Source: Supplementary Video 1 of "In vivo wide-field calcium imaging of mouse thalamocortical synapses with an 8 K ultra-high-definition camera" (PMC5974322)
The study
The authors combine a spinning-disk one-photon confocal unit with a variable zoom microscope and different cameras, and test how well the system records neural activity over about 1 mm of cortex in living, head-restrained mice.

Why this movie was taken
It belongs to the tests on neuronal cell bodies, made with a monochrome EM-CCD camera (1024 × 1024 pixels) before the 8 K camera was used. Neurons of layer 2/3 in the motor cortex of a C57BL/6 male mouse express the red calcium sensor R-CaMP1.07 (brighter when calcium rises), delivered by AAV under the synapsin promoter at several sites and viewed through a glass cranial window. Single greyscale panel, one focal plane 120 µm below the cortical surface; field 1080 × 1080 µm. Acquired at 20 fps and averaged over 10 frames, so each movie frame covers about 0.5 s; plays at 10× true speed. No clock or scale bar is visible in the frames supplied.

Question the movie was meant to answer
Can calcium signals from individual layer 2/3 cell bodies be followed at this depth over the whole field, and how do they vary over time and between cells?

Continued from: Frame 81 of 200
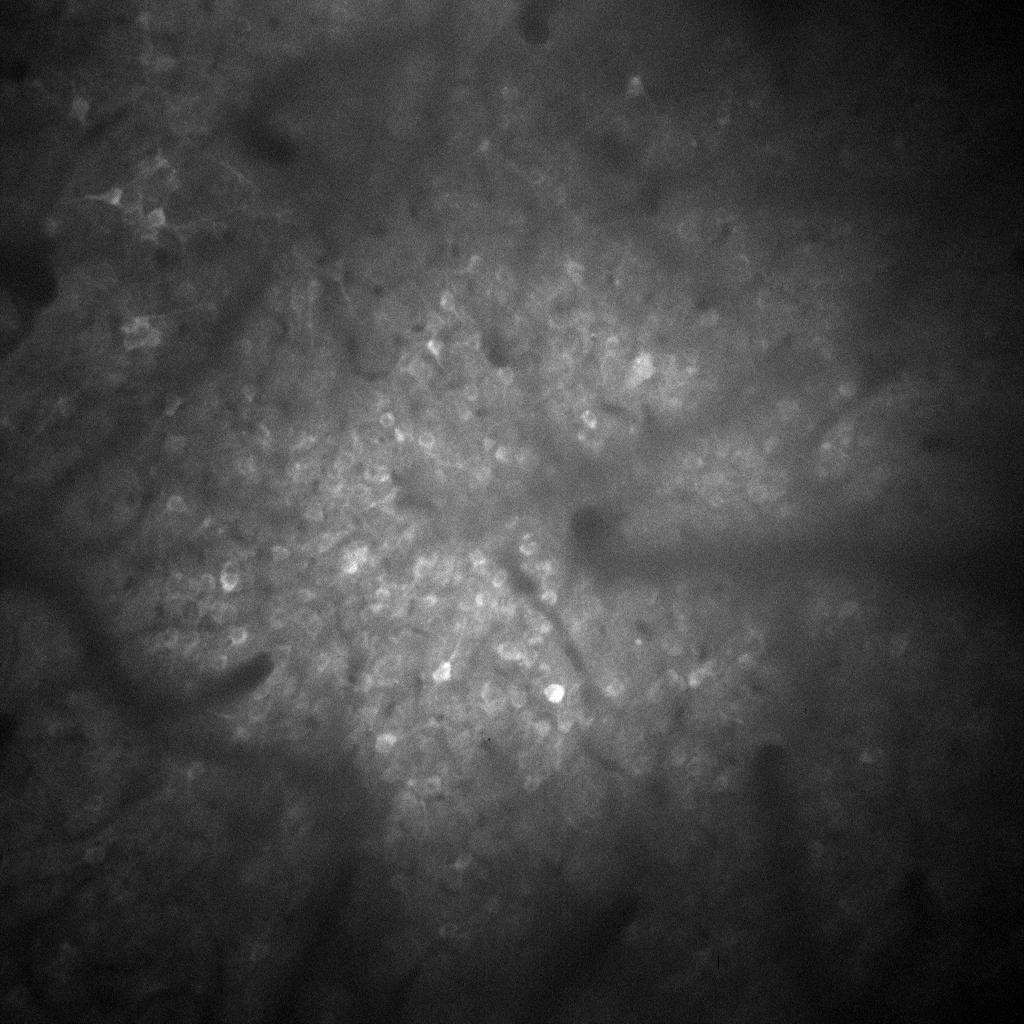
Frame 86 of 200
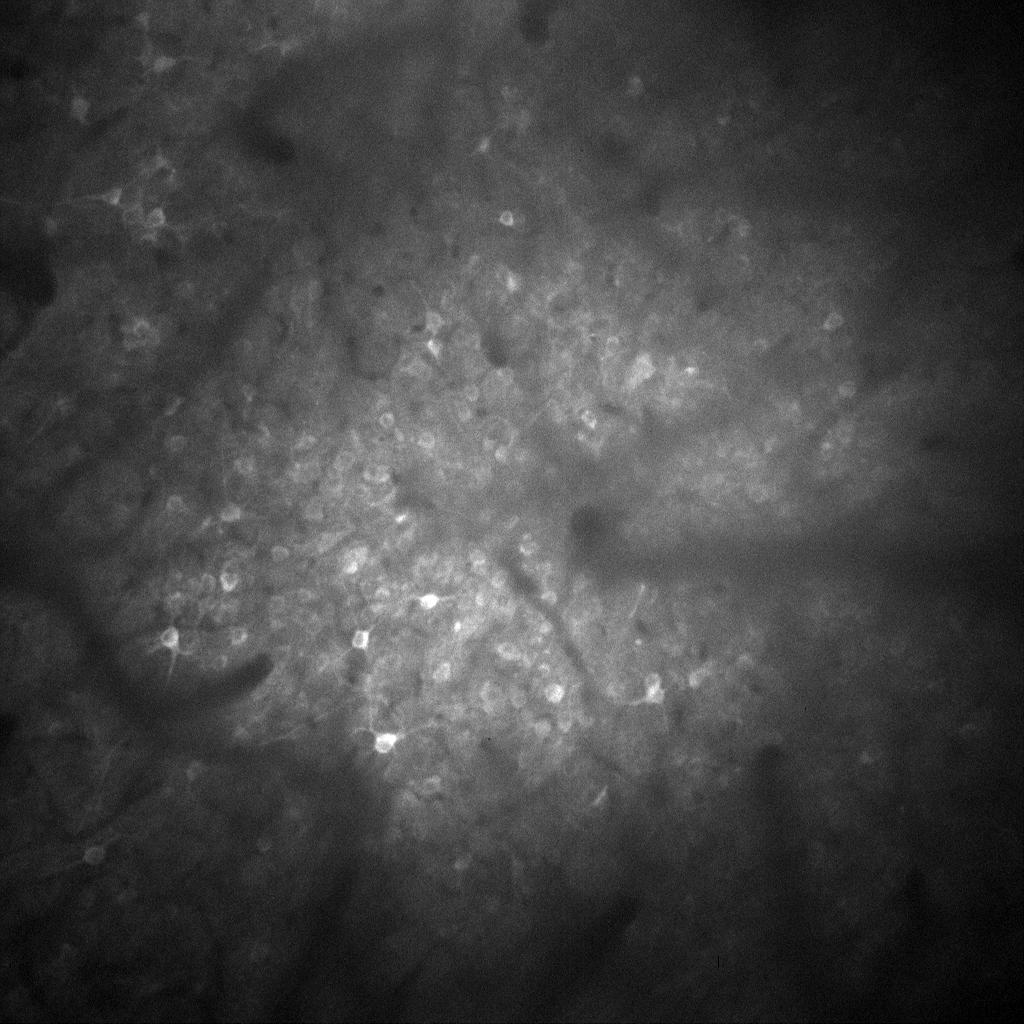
The network now recruits its largest number of neurons so far in any half second. At least five strongly rising somata, spread over more than 500 µm, load with calcium almost together, and weaker risers lie farther out. Several light their processes too, including an already visible soma at the lower edge of the cluster and one beyond the lower end of the slender vessel, as expected if bursts send spikes back into dendrites. With no front crossing the tissue, shared input still explains this better than local spread.

The preceding 2 s were more staggered, but activity stayed raised, so this burst crowns the build-up rather than breaking a silence. A distant soma with processes flared at 0.5 s, then a neuron in the upper cluster with its upward process at 1 s, then a forked process, probably a dendrite, at 1.5 s that has nearly gone. Meanwhile the very bright soma by the vessel clears its calcium and its dim centre returns, supporting saturation rather than nuclear filling.

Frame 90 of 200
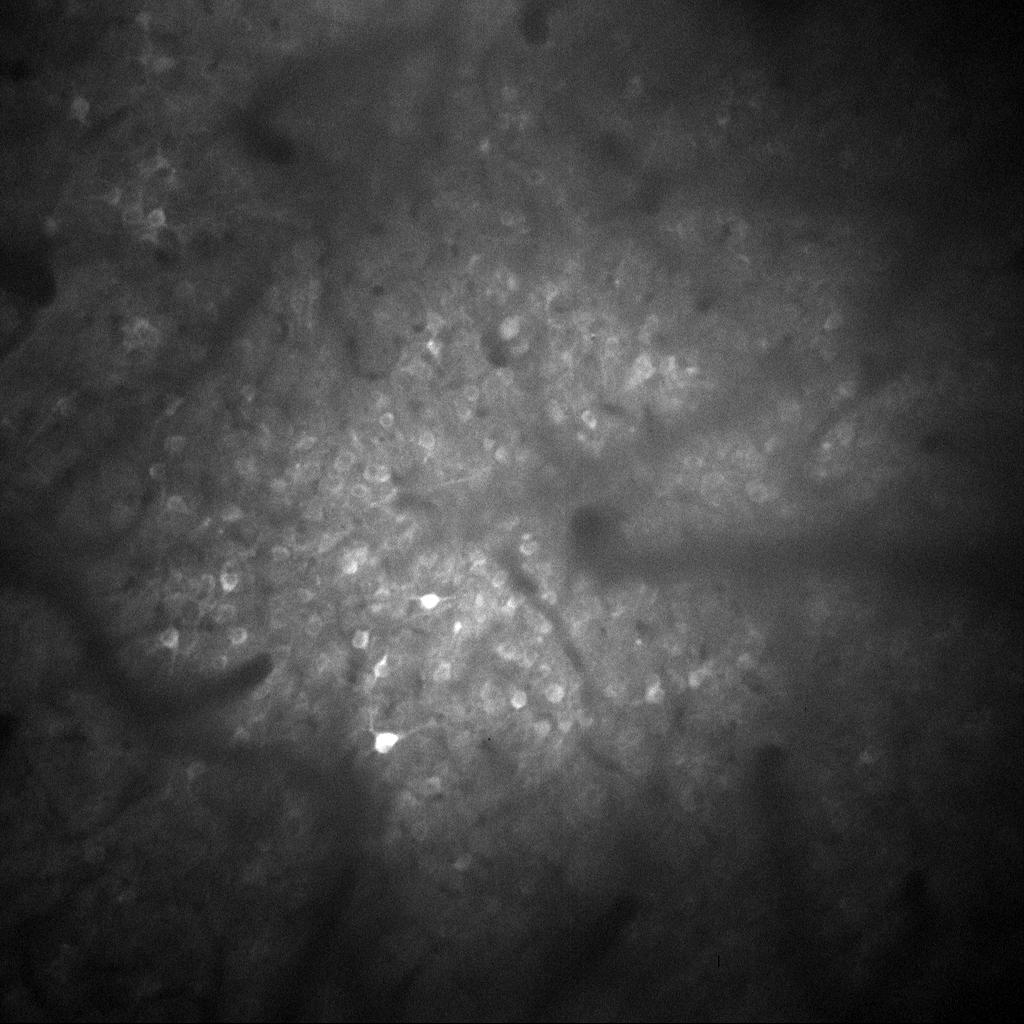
The large burst starts to subside, though recruitment has not stopped: over 2 s many of its neurons fall to roughly half of their peaks while two keep high loads and other cells join. The soma at the lower edge of the cluster climbs further, turning from ring-like to solid within 0.5 s, and its dendrites stay visible; the spindle-shaped soma deeper in the cluster also remains solid. Continued spiking probably sustains both, though display saturation could hide early decay.

In contrast, the soma beyond the lower end of the slender vessel dims along with its processes, as do those at the curved vessel and in the distant side patch, consistent with a shared drive that ended quickly.

Activity is already passing to other cells. A soma beside a small dark vessel in the upper cluster brightens by about 1 s. Two more, about 150 µm apart in the lower cluster, light together near 1.5 s, and one is still bright at the end while the other begins to dim. A thin process, probably a dendrite, appears last. With about 50 sites still above baseline, more than twice the level before the build-up, the network has not yet returned to sparse firing.

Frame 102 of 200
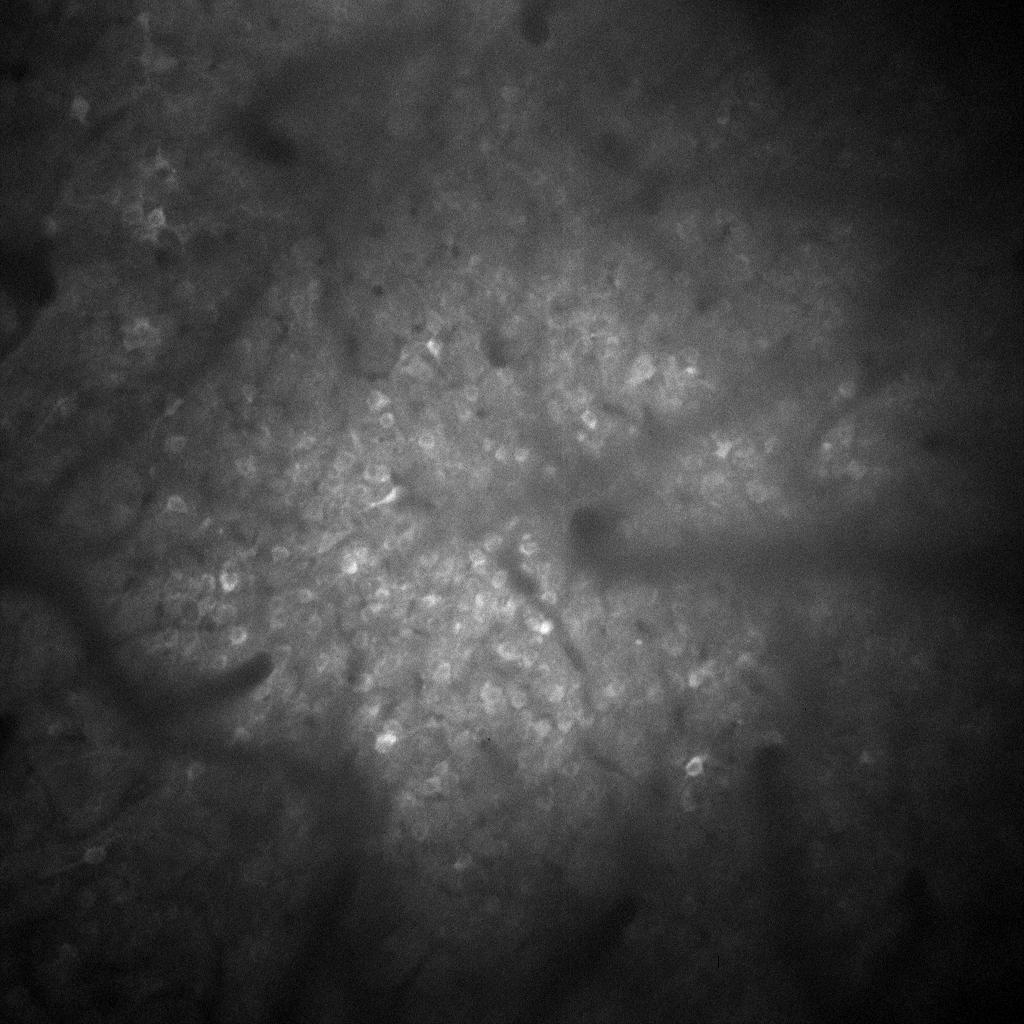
The burst's cells clear their calcium over these 6 s, but the network stays busy as firing is relayed through other neurons. About 30 to 60 sites are active at a time, roughly twice the level before the build-up. The spindle-shaped soma in the cluster keeps only about a quarter of its signal at 4 s. The soma at the lower edge clears at a similar pace, its dendrites fading first, and a ring-shaped neighbour touching it lights between about 2 and 3.5 s, which prolongs the glow there. Without new bursts, pumps and buffers probably outpace calcium entry in both.

Other neurons take over briefly. A forked process, probably a dendrite, lights in the upper cluster at 1 s; a lower-cluster soma and another near the oblique lateral vessel flare near 2 s. At 3 to 3.5 s, an elongated soma brightens with its process. Two adjoining somata beside the slender vessel peak near 4 s, then one fades while the other stays bright, so neighbours need not share firing duration.

At the end, a ring-shaped soma, a star-shaped one and a distant soma with a process brighten almost together, hundreds of micrometres apart. Three cells are too few to establish another coordinated episode.

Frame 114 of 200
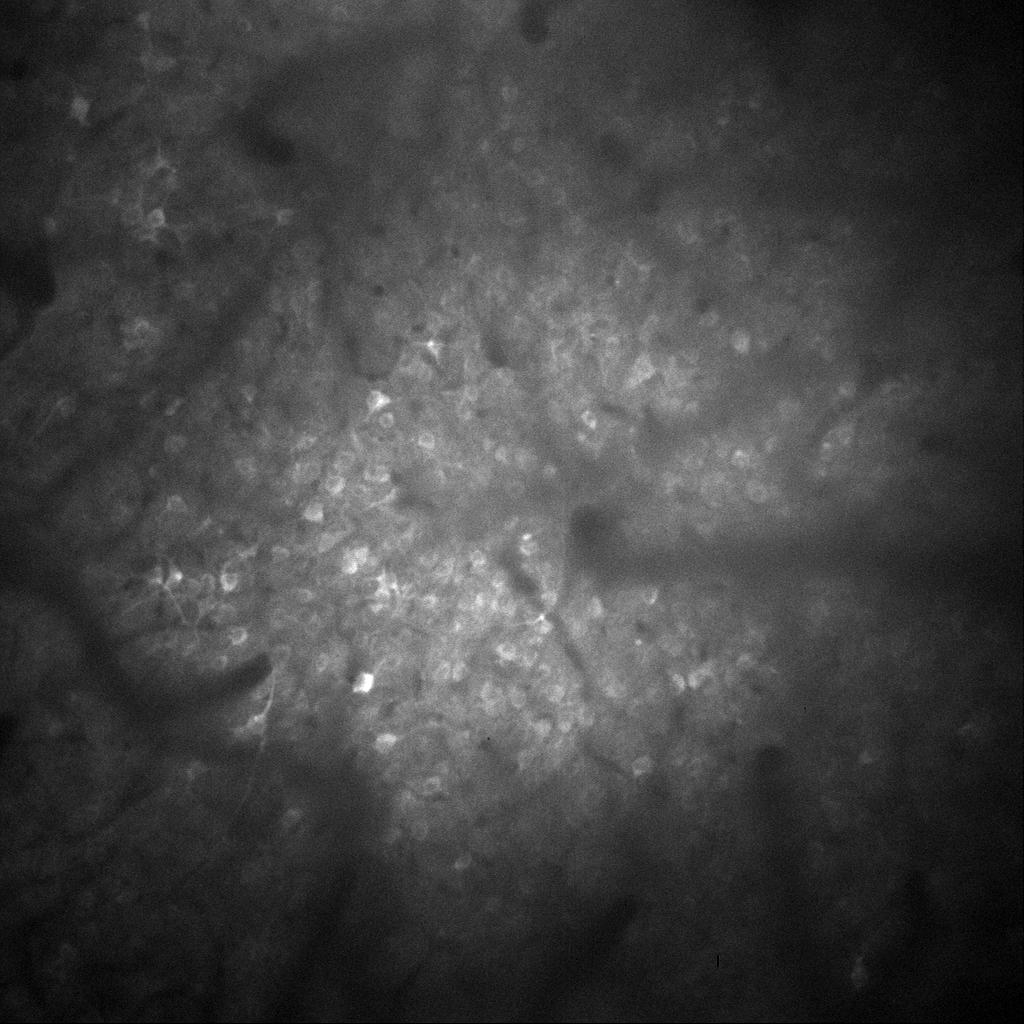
After a short fall in activity, the network recruits a wide set of neurons again, and this episode is rich in dendritic signals. The three cells that brightened together earlier clear their calcium within about 3 s without recruiting a wider set, so they probably marked no episode. Meanwhile a lower-cluster soma flares at about 1 s and fades slowly, and by 2.5 s the count of active sites has halved.

At about 4 s, a soma low in the cluster lights with a short process; it becomes solid and stays so as the process fades, suggesting continued spiking or slow somatic clearance. A soma higher up rises with it, and two more follow within 0.5 s, one of them triangular. At 4.5 s, several branches near the lower end of the slender vessel light together around one point, probably the proximal dendrites of one neuron.

Within the last second, a soma with branching processes in the lateral tissue, a long dendrite beside the tip of the curved vessel, branched processes in the cluster and by the slender vessel, and a distant soma all emerge, spanning about 800 µm. Some processes lack a clear soma and may belong to neurons outside this plane. The onsets show no order across the tissue, so shared input again seems likelier than local spread.

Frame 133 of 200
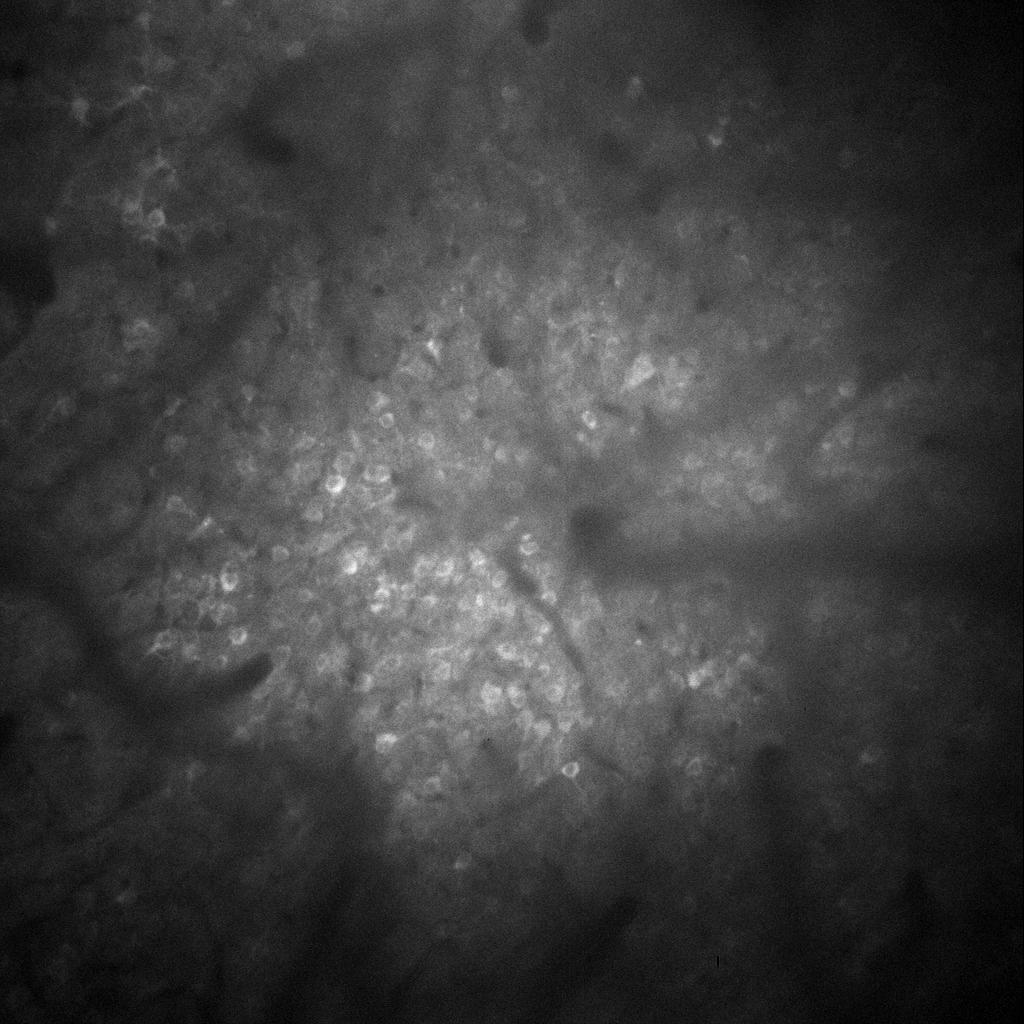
The episode passes into a sustained spell of high activity: for all 9.5 s some 40 to 60 sites are active at once, with firing relayed between cells, and the haze stays raised. Several seconds of renewed recruitment fit a lasting drive, perhaps a change in arousal or movement, better than one brief input, though neither is shown. The branching lateral soma loses about half its signal within 1.5 s, while the cell with the long dendrite by the curved vessel fades more slowly. The solid soma low in the cluster remains bright at 1.5 s and is ring-like by the end, so it probably stopped bursting.

About 2 s in, a tight clump of adjoining somata in the central cluster loads with calcium, along with two more neurons about 70 and 220 µm away. Shared input or recurrent excitation could link these cells, but chance overlap remains possible, and blur within the clump hides how many fired. Most of their calcium clears by 6.5 s, when a ring-like neighbour touching the clump peaks separately.

At 8.5 s about ten scattered sites rise sharply within one frame, from the far lateral tissue to the lower cluster. At the end, two ring-shaped somata nearly 400 µm apart, one with a thin process, are bright.

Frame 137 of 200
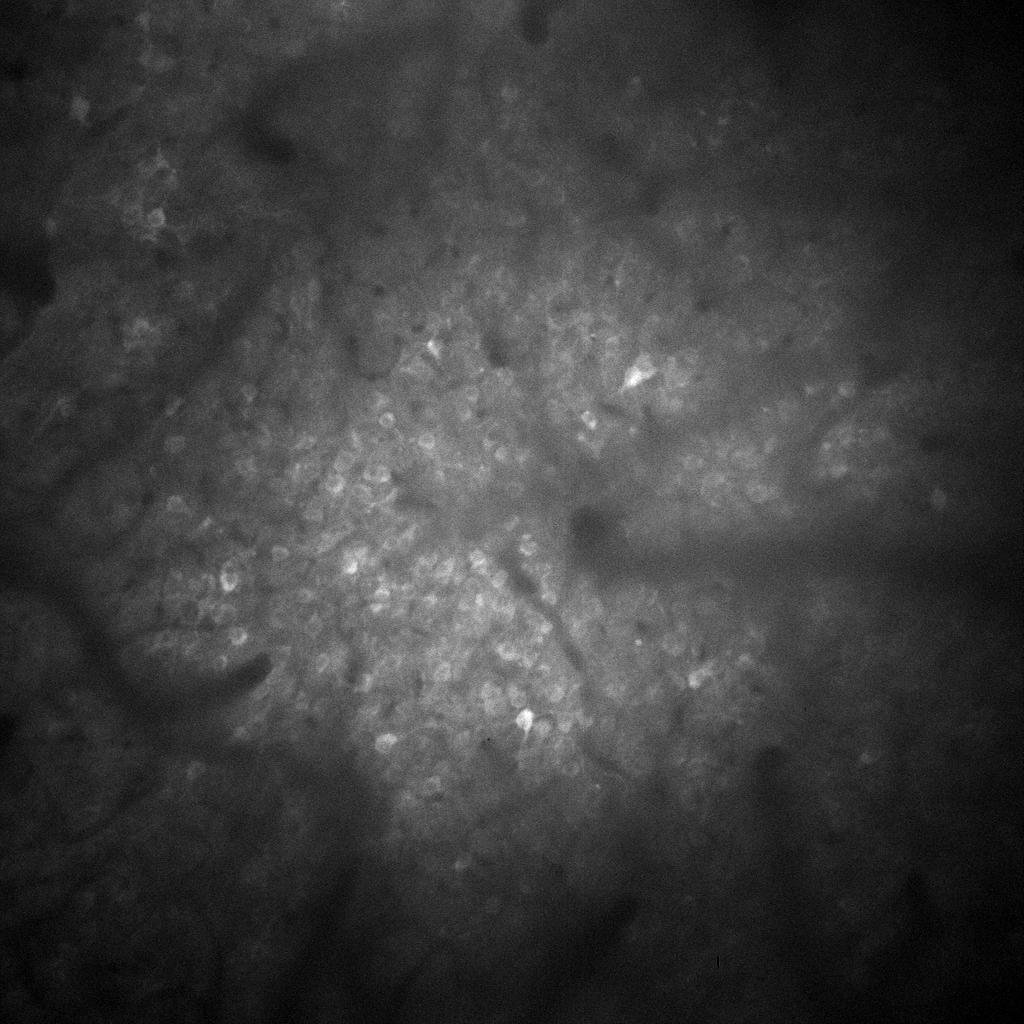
The sustained activity now collapses: over 2 s the number of active sites nearly halves and the haze drops by about 4%, while just one new pair of neurons becomes strongly active. Within 0.5 s, a soma low in the cluster that had been indistinguishable from its surroundings lights up with a descending process and a thin lateral one. An already visible teardrop-shaped soma, almost 400 µm away in the upper cluster, brightens with it. Two cells starting in the same 0.5 s could share input or coincide by chance, but they no longer recruit a wider set.

The lower soma stays near its peak through 2 s, probably because spikes continue, although display saturation could hide some decline. Its processes fade sooner, again consistent with faster clearance in thin dendrites. The teardrop-shaped cell has already lost a little of its signal. A faint soma near the far lateral margin also rises by about 1 s.

Of the earlier ring-shaped pair, the lower cell nearly disappears and the other becomes a modest ring. Cells recover one by one while the tissue stays in register, so a focus shift is unlikely.

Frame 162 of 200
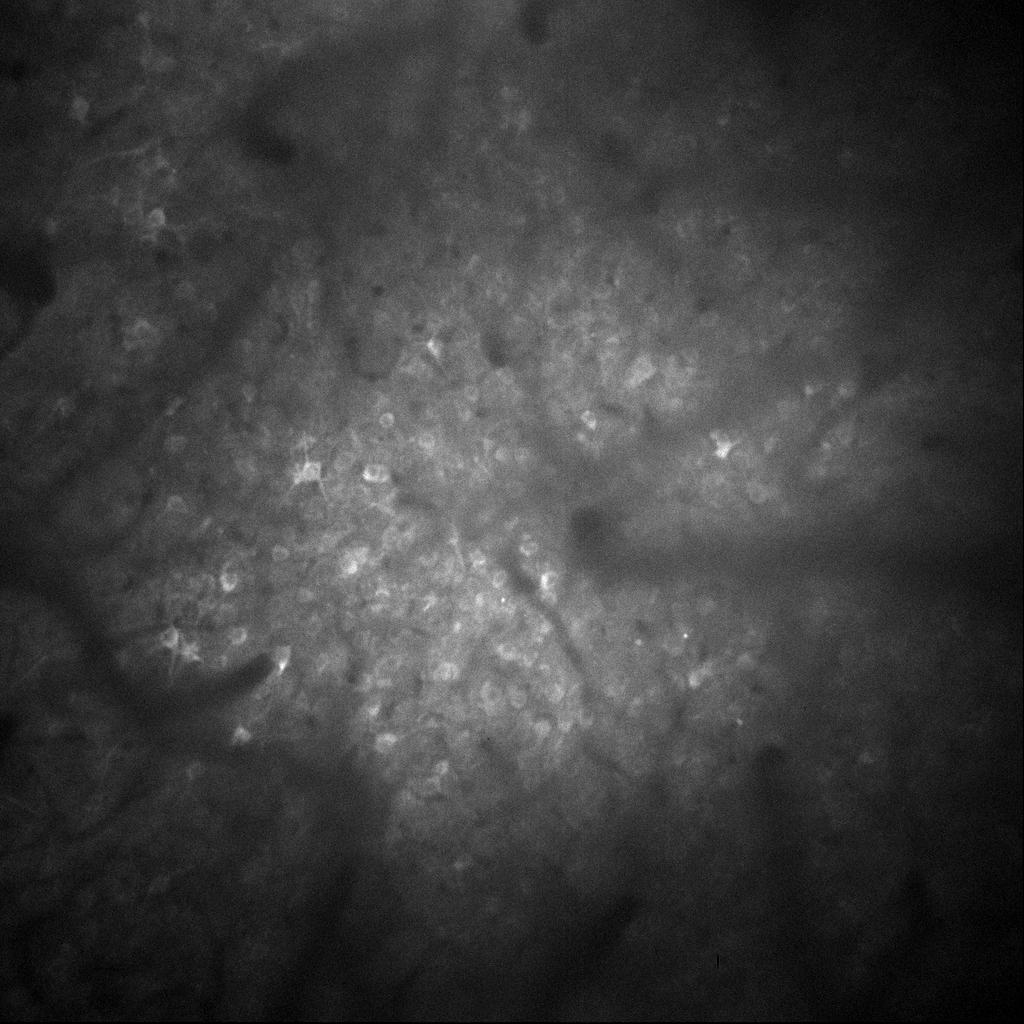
The network enters another near-coordinated episode at the end of these 12.5 s, after its quietest stretch. For about 7 s only 10 to 20 sites are active at once and the haze is lower than before, so whatever sustained the earlier activity has gone. The descending-process soma and the teardrop-shaped cell first clear most of their calcium, largely within 4 s. Two somata over 500 µm apart are bright at 2 s and mostly faded by 4 s. A soma beside the slender vessel and one near the far lateral margin are bright at 6 s, then fade. Near 9 s a weak, scattered rise doubles the number of active sites.

Over the last 2 s, a star-shaped soma lights with several processes, the same cell that led the recruitment near 12 s. It is joined by an angular soma in the side patch, cells with branches beside the curved vessel, and the slender-vessel soma for a second time. They span about 600 µm, and thin processes emerge in the dim lateral tissue. Two recruits were already rising: a ring-shaped neighbour and a soma at the curved vessel's tip. Shared input remains likeliest. This comes about 24 s after the previous clear onset, against 10 to 19 s between earlier ones, so recurrence looks irregular, not clock-like.

